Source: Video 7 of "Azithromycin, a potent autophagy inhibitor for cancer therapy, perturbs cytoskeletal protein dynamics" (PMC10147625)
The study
The authors look for the proteins that the antibiotic azithromycin binds in cultured human cancer cells, and test how these proteins relate to autophagy. Keratin-18 (KRT18), an intermediate filament protein, and α/β-tubulin, the building block of microtubules, are among the proteins they study.

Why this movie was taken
It belongs to a set of three that looks at keratin filaments when microtubules are targeted by drugs. The other two show cells given DMSO (the control) and paclitaxel, which stabilises tubulin. Here the cells received vinorelbine (VNR), which inhibits tubulin polymerisation; no azithromycin is mentioned. The cells are A549 human lung cancer cells expressing GFP-tagged KRT18, shown in greyscale, so bright lines are keratin filaments. Single-panel confocal time-lapse, started 24 h after VNR treatment, one image every 5 min for 3 h; the printed clock runs from 0.0 to 180.0 min. The vertical coloured bar at the left is not explained. The VNR dose for this movie and the scale are not stated.

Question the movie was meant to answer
How do the keratin filaments behave over 3 h in cells treated with vinorelbine?

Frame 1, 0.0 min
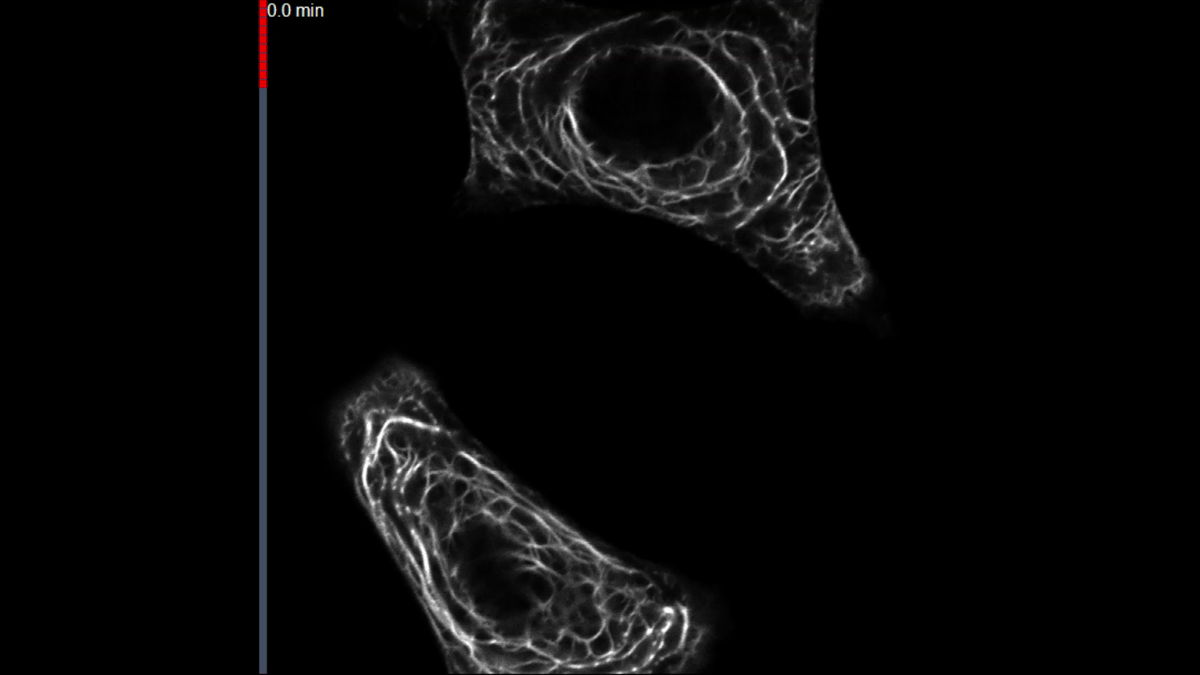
KRT18 pairs with a type II keratin, usually KRT8, to build non-polar, rope-like filaments that give epithelial cells such as A549 their mechanical resilience. In other epithelial cells, keratin precursors form mainly near the cell edge, move inward as they elongate and bundle, and join a cage around the nucleus, while some subunits are recycled. Actin flow drives much of this inward movement, and microtubule motors carry some keratin too. Vinorelbine blocks tubulin polymerisation, so the movie asks how keratin behaves when microtubule support and transport are impaired. Microtubules are unlabelled, so their loss must be inferred.

After 24 h in the drug, both cells still hold an extensive filamentous network. In one, bundles encircle the dark, keratin-free nucleus and link to a looser cytoplasmic mesh. The elongated neighbour carries thick cables along its long sides and an open mesh over and beside the nucleus. At its tip, one cable bends sharply, perhaps buckled by compression or contraction, beyond which lie only fine, short filaments and dots. These may be young, peripheral keratin, though filaments crossing the optical section would also look like dots. Keratin organisation therefore persists under vinorelbine; whether it is still being remodelled needs the later frames.

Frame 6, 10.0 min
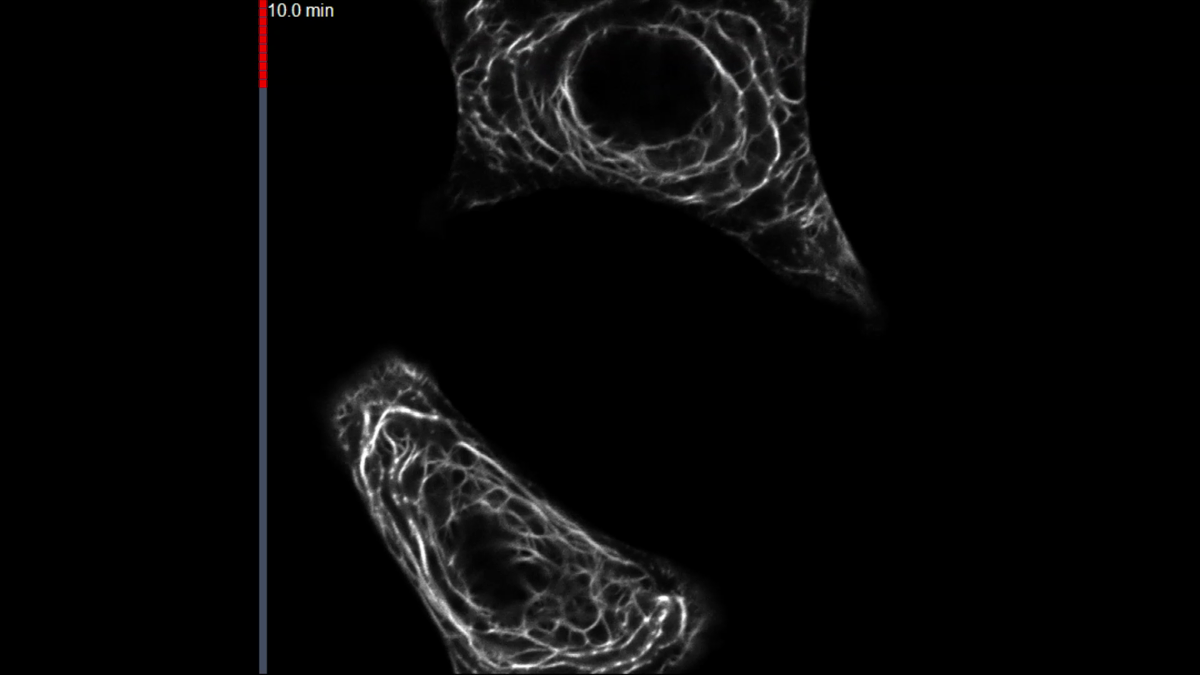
Keratin in the upper cell is being remodelled fastest where the cell edge changes shape, while the cage around the nucleus stays largely intact. One process narrows within 5 min from a blunt lobe to a point, and its tangle of fine filaments is rearranged, leaving by 10 min sparser filaments in the tip and a strand along its lower edge. On the opposite side a keratin-poor corner extends outward, and by 10 min a filament lies along its margin. It could have been drawn out with the edge, assembled there, or come into focus.

The perinuclear bundles keep their pattern as they shift with the nucleus, more than the neighbour's network does, so drift alone is unlikely to explain it. Probably actomyosin, which vinorelbine does not directly target, is pulling on a linked keratin network.

The elongated neighbour keeps its thick cables and sharp bend, so that bend is not a fleeting buckle; only its fine tip mesh changes noticeably.

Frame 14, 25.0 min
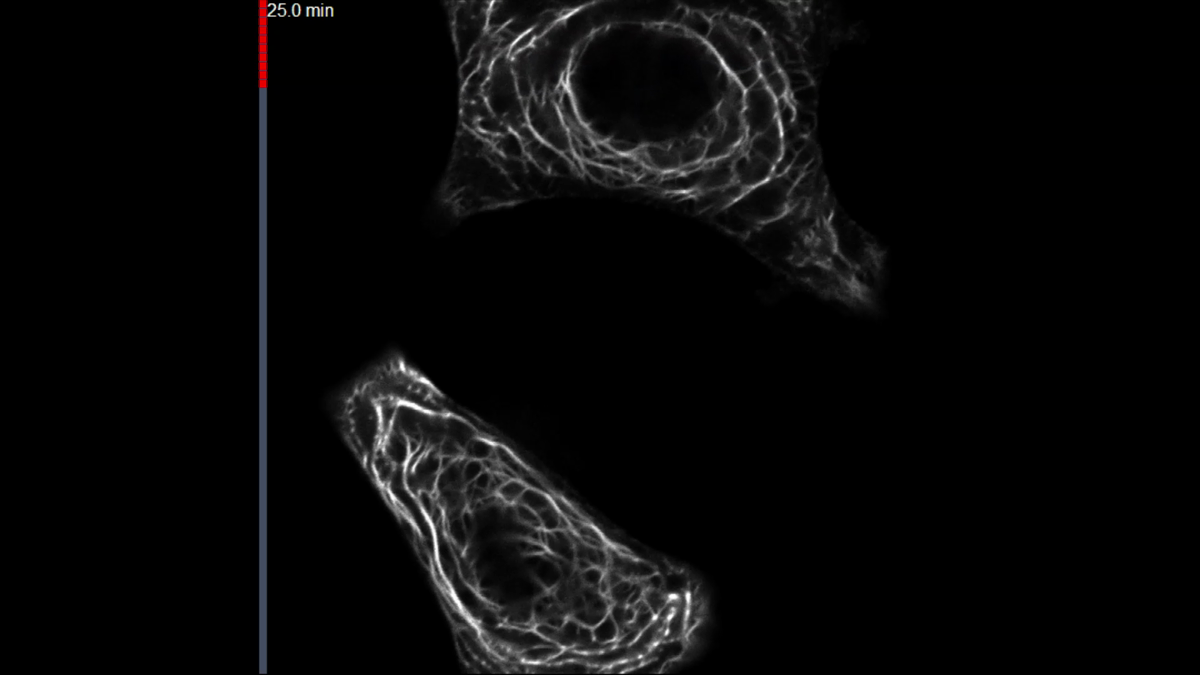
The elongated cell's thick cables change appearance together, within one 5 min step (15 to 20 min), which is more easily explained by the cell tilting slightly through the optical section than by cables being rebuilt. The rounded bend becomes a narrow peak as one limb thins and dims, while beside it an interrupted, dotted strand becomes a continuous cable running down the flank. Filaments may have joined or bundled end to end, but a cable settling into the focal plane as its neighbour leaves it would give both changes at once. Fine keratin at the tip gathers into a brighter band along one margin, building up over several images, so real remodelling is likelier there. The mesh over the nucleus shifts sideways largely as a unit while the upper cell's nucleus barely moves, so this is cell movement, probably actomyosin-driven, carrying a linked network.

In the upper cell, the narrowed process broadens again and sends out a side lobe containing fine keratin, so its earlier narrowing was reversible. The opposite corner pulls back slightly and holds more filaments, while the perinuclear cage persists. Keratin thus remains mobile under vinorelbine, though without labelled tubulin, help from residual microtubules cannot be excluded.

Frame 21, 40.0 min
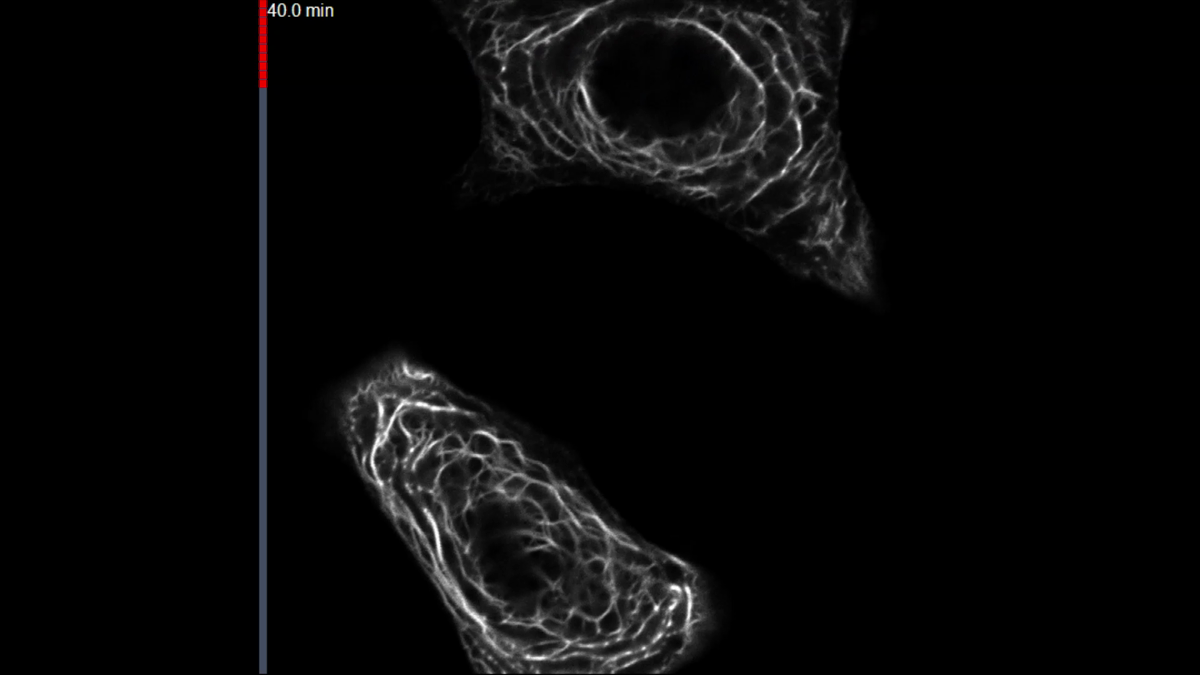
The upper cell moves a short way bodily, its nucleus and keratin cage travelling together toward the broad process by about a tenth of the nucleus's length, mostly at 30-40 min. The opposite corner retracts, and the filament once lining its margin is lost from view. The process tip advances little and its side lobe withdraws, so the distance between nucleus and tip shortens. The elongated neighbour's nuclear mesh stays nearly in place sideways, arguing against stage drift. This resembles rear retraction, probably by actomyosin, with the linked keratin cage carried along. Short filaments between cage and process become more clearly parallel, perhaps aligned by tension.

In the elongated cell, the flank returns to nearly the pattern it had at 10-15 min: the thinned limb of the peaked cable is thick again, and the strand that had looked continuous is broken and dotted in the same places. Filaments that had joined and then broken would be unlikely to restore the same breaks, so these cables probably persisted and moved out of and back into the focal plane. A cable on the flank facing the upper cell separates from the peak and turns wavy, a newer change, perhaps slackened by local shortening. The overall network persists.

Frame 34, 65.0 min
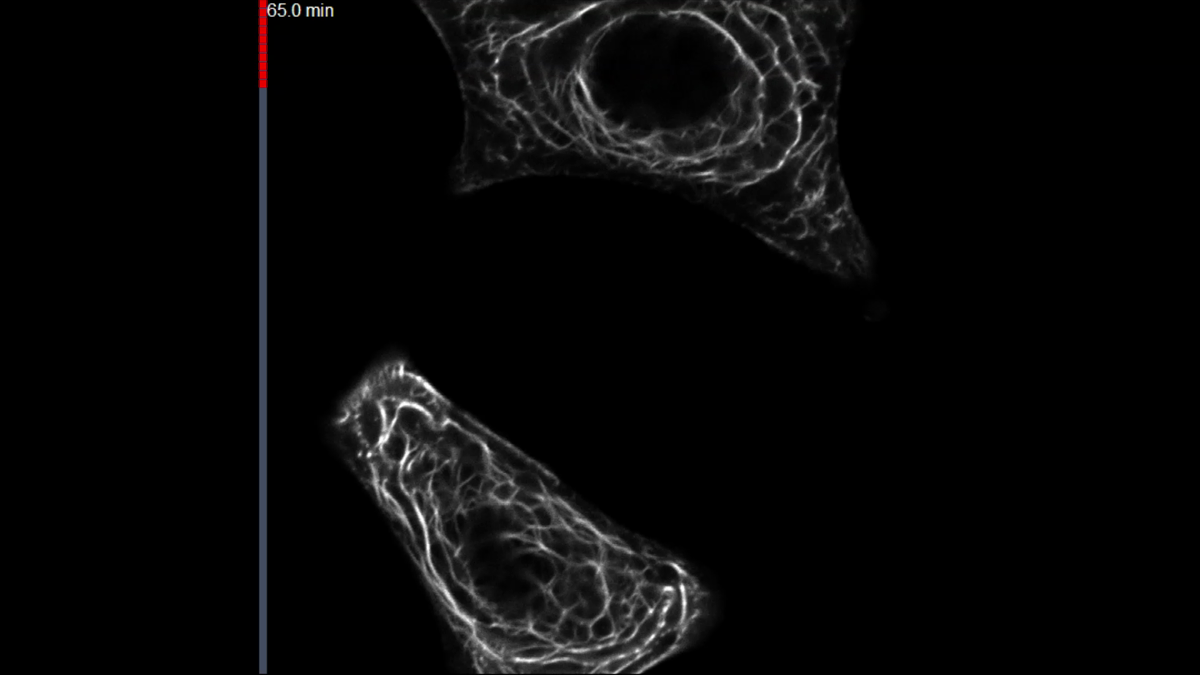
The upper cell's movement toward the broad process stops: its nucleus and cage hold their sideways position while the cell edge stays active at both ends. The opposite corner extends again into a sharp point with only sparse keratin. The process puts out a side lobe of fine filaments at 50-55 min, withdraws it by 60, and ends shorter and tapered, its keratin becoming a looser tangle with only some filaments still parallel. The nuclear cage persists, and an outer bundle now curves in beneath it, perhaps incorporated into it. Edge activity without net travel fits actomyosin acting with poorly stabilised polarity, which microtubules support in many cells, though this movie contains no untreated cell.

In the elongated cell, the dotted flank cable becomes continuous again by 50-55 min, when the whole flank resembles its state at 25 min. Such a recurrence points to the cable re-entering the focal plane rather than to a break being repaired. Change is sharpest between 60 and 65 min: the flank facing the upper cell draws inward, its looped mesh loses definition, a straight strand lines the margin, and the peaked cable's limb kinks. The margin's displacement makes local contraction likely, although a focus shift probably contributes.

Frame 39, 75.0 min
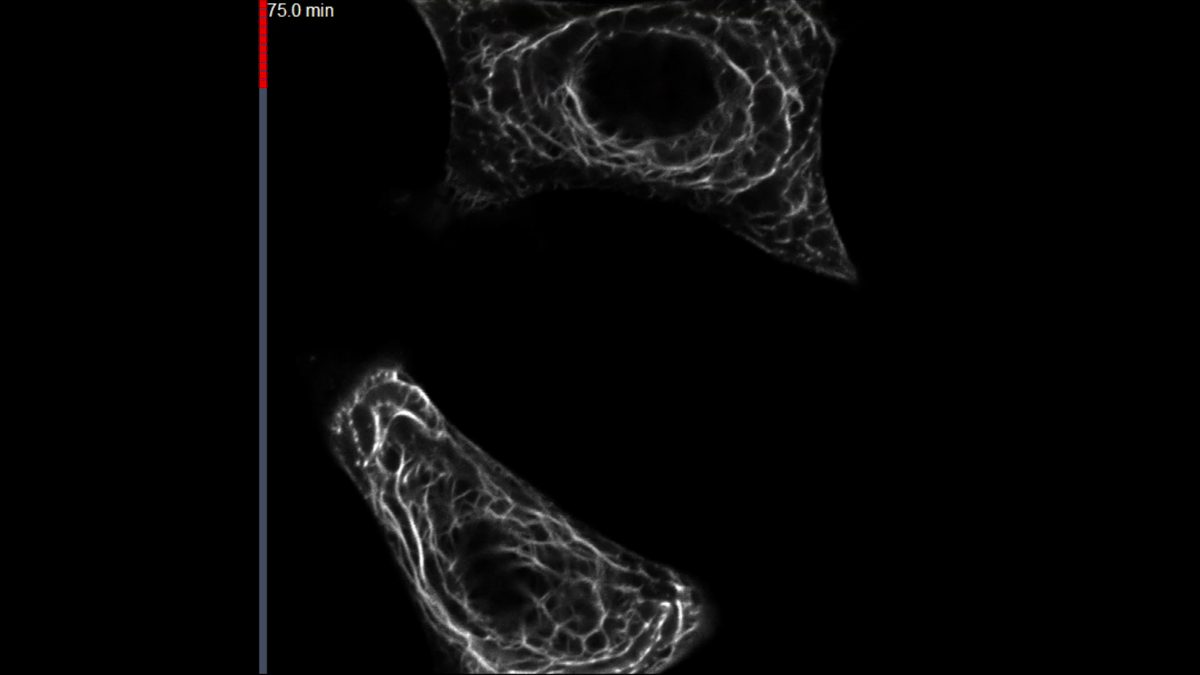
The upper cell now shifts toward the corner it was extending, and fine keratin fills that corner. The sharp, sparse point blunts by 70 min and by 75 min is a broader lobe with many short filaments. Diffuse KRT18 haze beyond it suggests a protrusion or bleb partly out of focus, perhaps holding unassembled keratin. Local assembly, inward flow or focus change could each add filaments here. The nucleus and cage follow mostly after 70 min, while the opposite process narrows to a spike and retracts slightly. Both cells jump together away from the upper cell's side at 70-75 min, which is probably drift; the sideways movement is about twice as large in the upper cell, so part of it is its own. Its direction is opposite to that at 40 min, again fitting poorly sustained polarity.

In the elongated cell, the kinked cable's continuation straightens and thins, and the marginal strand loses its separation from neighbouring filaments, leaving fine, near-parallel strands along the flank. This continues the change seen at 65 min, so tension or contraction seems likelier than a momentary focus shift. The nuclear mesh and opposite cables persist.

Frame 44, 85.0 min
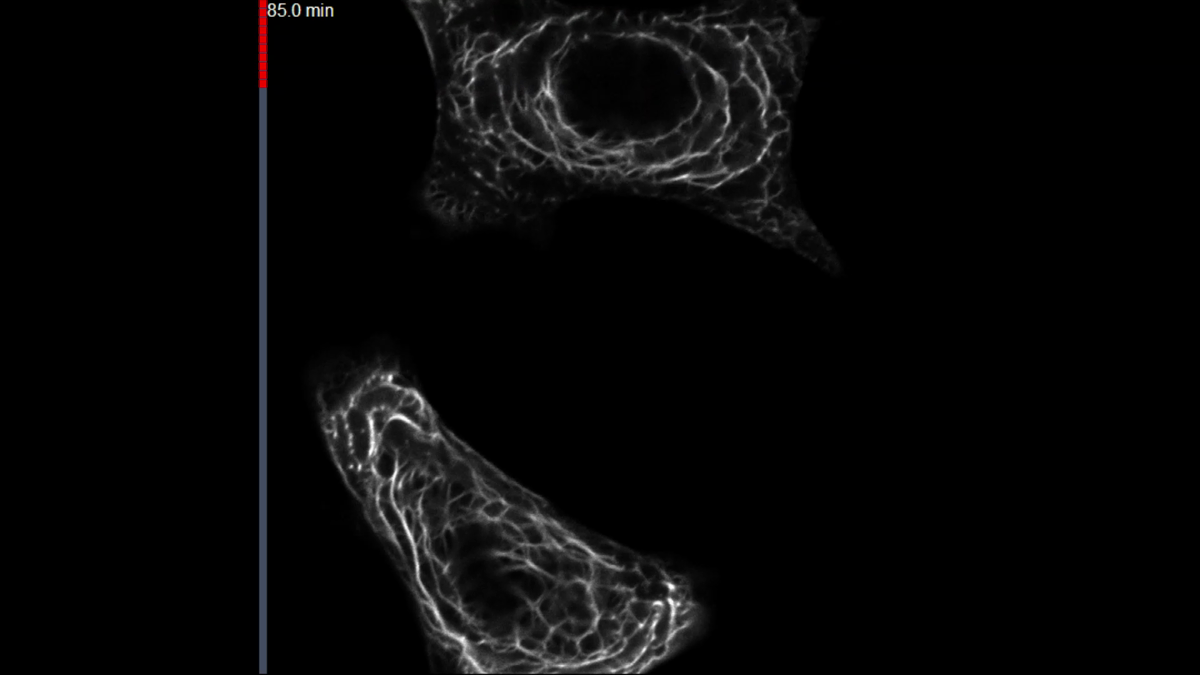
The upper cell continues toward its broad corner, carrying the nucleus and keratin cage with it, mostly after 80 min. Both cells share a small sideways shift, probably drift, but the upper cell moves clearly farther. Its leading lobe now holds short filaments fanning toward the edge, while the hazy signal beyond has become a defined margin, so a protrusion probably settled into the focal plane.

At the trailing side, keratin in the tapered process thins: its fine tangle looks dotted at 80 min and leaves a faint, sparse mesh by 85 min as the tip withdraws. The outer bundle bordering it becomes beaded, then its two parts separate. Inward transport, disassembly or tension could each contribute, though tilt out of focus could mimic the loss. The inner cage stays intact, as if more firmly anchored around the nucleus.

The elongated cell keeps its cables and nuclear mesh, but its tip extends a faint lobe with diffuse KRT18 and a thin filament at its side.

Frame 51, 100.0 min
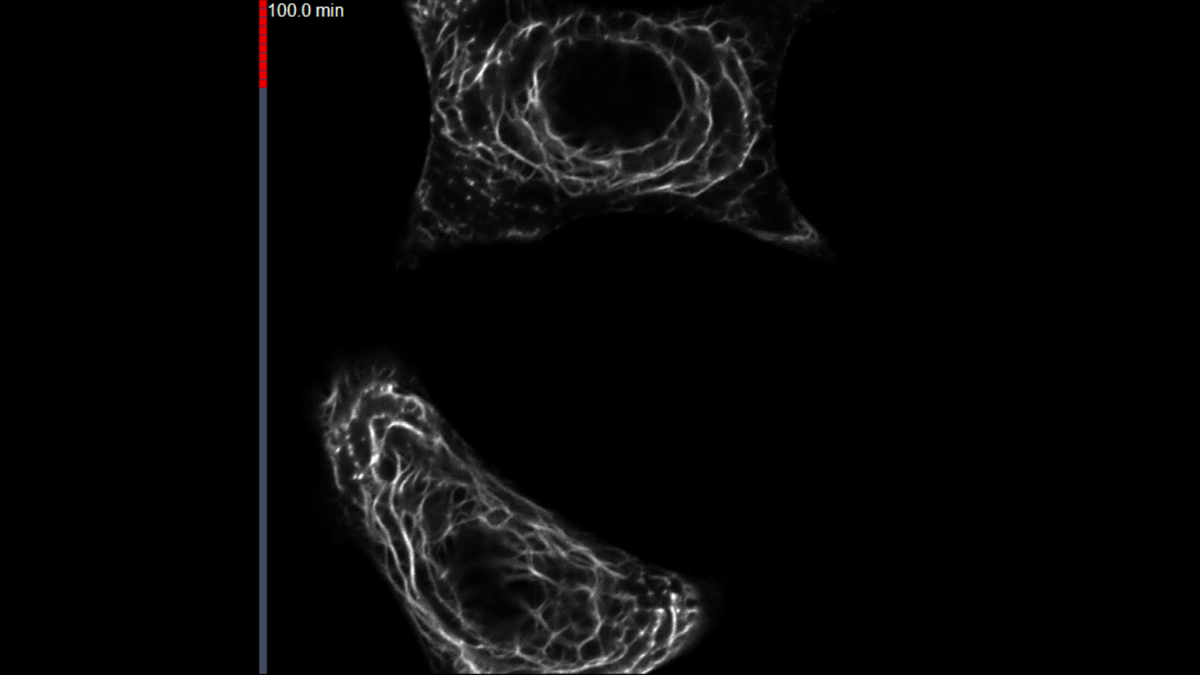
The upper cell keeps shifting toward its broad corner, carrying the nucleus and cage with it while the neighbour hardly moves sideways, so this polarity has now lasted about 25 min, longer than earlier swings. The corner extends into a sharper point. Behind it, KRT18 appears mainly as scattered dots and short pieces, with a strand gathering along the lower margin from 95 min. This fits young keratin particles near an advancing edge, although filaments crossing the optical section would also look like dots.

The trailing process is still active: it pushes out a sparse, meshy lobe at 90-95 min, then collapses to a narrow tip by 100 min, its keratin compacted into a brighter marginal strand. That favours contraction sweeping filaments together over wholesale disassembly. The outer bundle that had separated now looks continuous, though beaded, so that break was reversible or partly a focus effect.

In the elongated cell, fine filaments fill the formerly hazy tip lobe, by local assembly, movement into it or refocusing, while its main cables persist.

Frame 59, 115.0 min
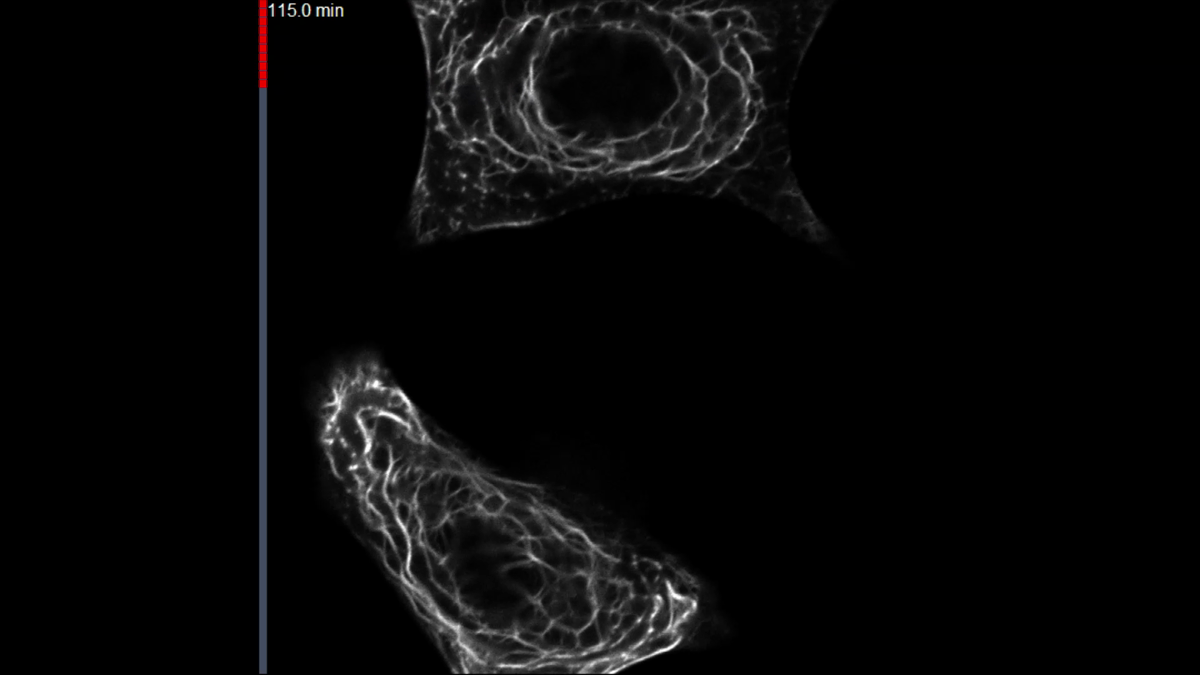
The upper cell stops advancing toward its pointed corner by about 105 min. Its nucleus and cage shift mostly along with the neighbour, probably drift, while the corner tip blunts slightly, so that polarity lasted about 30 min. Behind the corner, the short marginal strand grows stepwise into a continuous KRT18 cable along the concave edge. The dots nearby keep the same arrangement through these 15 min instead of streaming toward the nucleus, as freely moving precursors would be expected to do. They may be anchored particles, or filaments that cross the optical section, so the cable could have formed from particles, from filaments swept together, or by refocusing. On the opposite side the cell margin moves outward, and the process's compacted strand dims over 5-10 min into a sparse mesh. The compaction was thus temporary, as local contraction releasing would predict, although tilt out of focus could contribute.

In the elongated cell, the near-parallel cables at the end away from the hazy tip lobe converge by 105 min into a bright, angular bundle, probably pulled together by tension. Keratin in the tip lobe gathers into brighter clusters, while the nuclear mesh keeps its pattern. Remodelling thus remains mainly peripheral.

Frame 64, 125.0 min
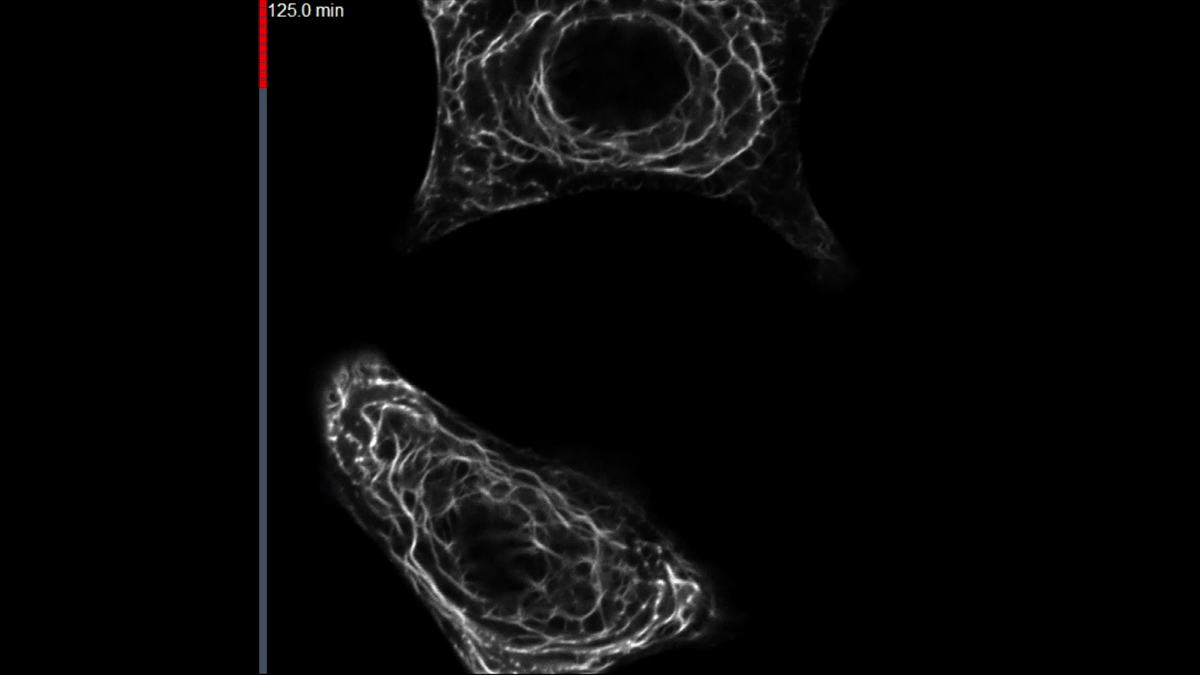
The elongated cell's flank facing the upper cell now seems to relax: its near-straight strands bow outward and turn wavy, and fine, faint filaments appear beyond them. This partly reverses the inward draw seen at 65 min and fits a local drop in actomyosin tension, though a focus shift could reveal some of these filaments. The peaked cable opens into two strands around a small gap, mostly by 120 min, so bundled keratin can probably splay apart as well as merge. At the opposite end, the bright, angular bundle also loosens into separate strands. The nuclear mesh keeps its pattern.

Both cells shift slightly the same way, but the upper cell's nucleus and cage move farther, away from the dotted corner, as the opposite process lengthens and gains a hazy tip. Polarity may be swinging back again. In the narrowing corner, the arrangement of KRT18 dots, steady until 115 min, changes abruptly by 120 min, when short, linked filaments replace many of them. Particles could have joined, but so sudden a change across the whole patch also fits filaments tilting into the focal plane or being crowded together as the corner narrows.

